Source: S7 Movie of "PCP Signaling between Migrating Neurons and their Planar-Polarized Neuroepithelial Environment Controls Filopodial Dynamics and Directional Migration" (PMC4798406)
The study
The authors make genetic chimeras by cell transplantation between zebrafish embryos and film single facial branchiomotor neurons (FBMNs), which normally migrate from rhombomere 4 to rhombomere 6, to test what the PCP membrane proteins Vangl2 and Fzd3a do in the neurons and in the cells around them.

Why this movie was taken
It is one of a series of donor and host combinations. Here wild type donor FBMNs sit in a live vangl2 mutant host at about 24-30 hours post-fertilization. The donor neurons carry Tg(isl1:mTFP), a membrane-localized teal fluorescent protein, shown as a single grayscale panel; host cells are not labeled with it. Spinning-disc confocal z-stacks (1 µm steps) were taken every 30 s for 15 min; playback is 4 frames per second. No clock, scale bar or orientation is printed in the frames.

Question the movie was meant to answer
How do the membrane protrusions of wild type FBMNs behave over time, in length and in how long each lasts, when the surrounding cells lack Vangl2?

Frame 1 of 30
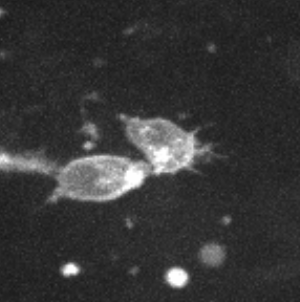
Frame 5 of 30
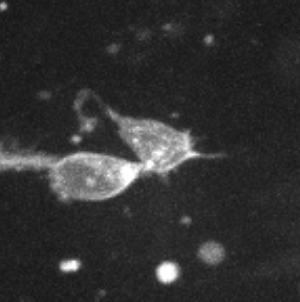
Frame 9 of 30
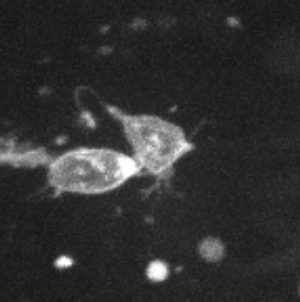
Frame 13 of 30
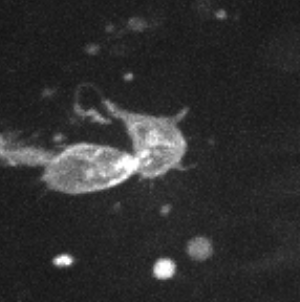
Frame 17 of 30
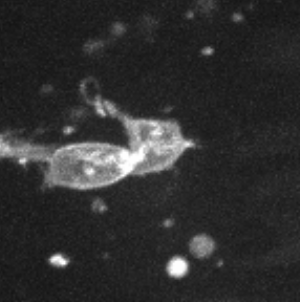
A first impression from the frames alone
The trailing process folds into a loop that closes by zippering onto its own base. Seen: an open hook with a compact free end (frames 1-10) spreads and turns back toward the rear taper (frames 11-16). It then lies beside the taper (17-26), and by frames 27-30 the two limbs run together as one thick stalk with a small eye of loop left. Closure moves from the neck outward, as expected if adhesion spreads along paired membranes. Inference: this may be self-fasciculation of an axon-like process that fails to avoid its sister membrane or lacks a more adhesive host path. Simple slackening or projection overlap could look similar. Neither the background nor a pure filopodium-lifetime readout covers this behaviour.

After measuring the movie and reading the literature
A neuron's process bends back onto its base
In one migrating zebrafish neuron, a short process with a bulky, growth-cone-like tip curls back to the base it grew from and stays there as a small loop, but one flat movie cannot show whether the two strands then zip together or only overlap and remodel.

Two things must be said first. Whether the two limbs touch in depth cannot be tested, because no z-planes are available; and the one test of pairing that could be run, brightness, did not support it. The event was seen once, and in 0 of 5 other movies.

A wild type facial motor neuron in a vangl2 mutant host carries a short process on its left, lateral side. In frames 1-14 this is a thin arc ending in a broad, shape-changing bright tip, like a small growth cone. The arc reaches the cell's rear taper from about frame 3; in frames 1-2, and in S7 Fig D, no link is visible. At frames 15-16 the tip meets the taper. The two bright ends lie side by side for about 11 frames under a thin loop. By frames 27-30 there is one stalk with a small eye. The first reader's description of the shapes is right.

The order of events is not a simple closing. The eye was smallest just after contact (310-334 px2, frames 15-17), grew to 506-674 px2 in frames 21-25, and only then fell to 358-430 px2. In frames 25-30 the point where the limbs part moved 14 px outward, of which 5-7 px is movement of the cell; the net advance is 7-9 px, about 0.6-0.7 um in 2.5 min. That is just below published zippering speeds in culture, 0.3-2 um/min. Against pairing, the final stalk is no brighter than the taper was alone, a single limb thickens beyond the junction, and total signal falls. The bulky tip may be withdrawing or spreading along its own limb.

My best account is a misdirected nascent axon whose growth cone turned back, met its own base and stayed (about 60%). The meeting in projection is seen; contact, adhesion, axon identity and zippering are untested. Nothing can be said about host Vangl2.

The paper shows this hook in Fig 6D without comment, its arrows marking only filopodia. Its text passages do not mention loops, and S6, S8 and S9 Figs do not show one. The nearest paper opened is PMC8843091, zippering between different neurites in living worms. What is left as new is a process meeting its own base in a living vertebrate, seen once; nine searches found no such film, which is weak evidence of absence. Single z-planes and longer filming would decide between pairing, withdrawal and overlap.

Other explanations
Rivals 1 and 2 are two readings of the late phase (frames 26-30) of the best explanation; 3 and 4 compete with it.
1. The two limbs zipper together by self-adhesion: about 20%. For: net neck advance of 7-9 px in frames 25-30 and merging of the two bright ends. The speed, about 0.25 um/min, is just below the 0.3-2 um/min reported in culture. Against: no doubling of stalk signal, thickening of a single limb beyond the junction, earlier growth of the eye.
2. The bulky tip withdraws or spreads along its own limb, the stalk being mostly old taper: about 40%. For: tip shrinks at frames 25-26, left limb thickens, signal falls. Against: a thick stalk persists and the neck does move.
3. Overlap in projection without contact: about 20%. For: flat projections from 1 um steps. Against: the ends move together for about 11 frames.
4. Strand of another donor cell or debris: about 10%. For: no link in frames 1-2 or S7 Fig D. Against: continuous thin arc to the taper from about frame 3.
5. An effect of vangl2-mutant surroundings: untestable with one event.

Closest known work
Nearest: PMC8843091 (opened): retrograde zippering of neurites in living C. elegans by differential adhesion, after tip contact. Differs: the partner is another neuron. Left as new: a process meeting its own base, in a vertebrate, seen once, with zippering unproven.
PMC5478281 (opened): zippering of axon shafts in mouse olfactory explants, vertex speed 0.3-2 um/min, loop collapse. Differs: culture, different axons, tension measured.
PMC5055392 (opened): Cadherin-2 in facial branchiomotor neurons, neuron-to-neuron and soma-to-axon contact. Differs: no self-contact in the passages read.
PMC2959082 (abstract only): self-avoidance between neurites of one cell, the opposite rule.
Nine searches returned no film of a neuron's process folding onto its own base in vivo.

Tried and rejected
Threshold hole-filling for the eye missed eyes that are plainly visible and was dropped for ray tracing from hand-placed centres. Automatic soma-corner detection and a rotated-axis neck measure jumped between structures and were dropped, then replaced by template matching with a known-shift control. The stalk-brightness test did not support pairing. A host-Vangl2 link was rejected as untestable.

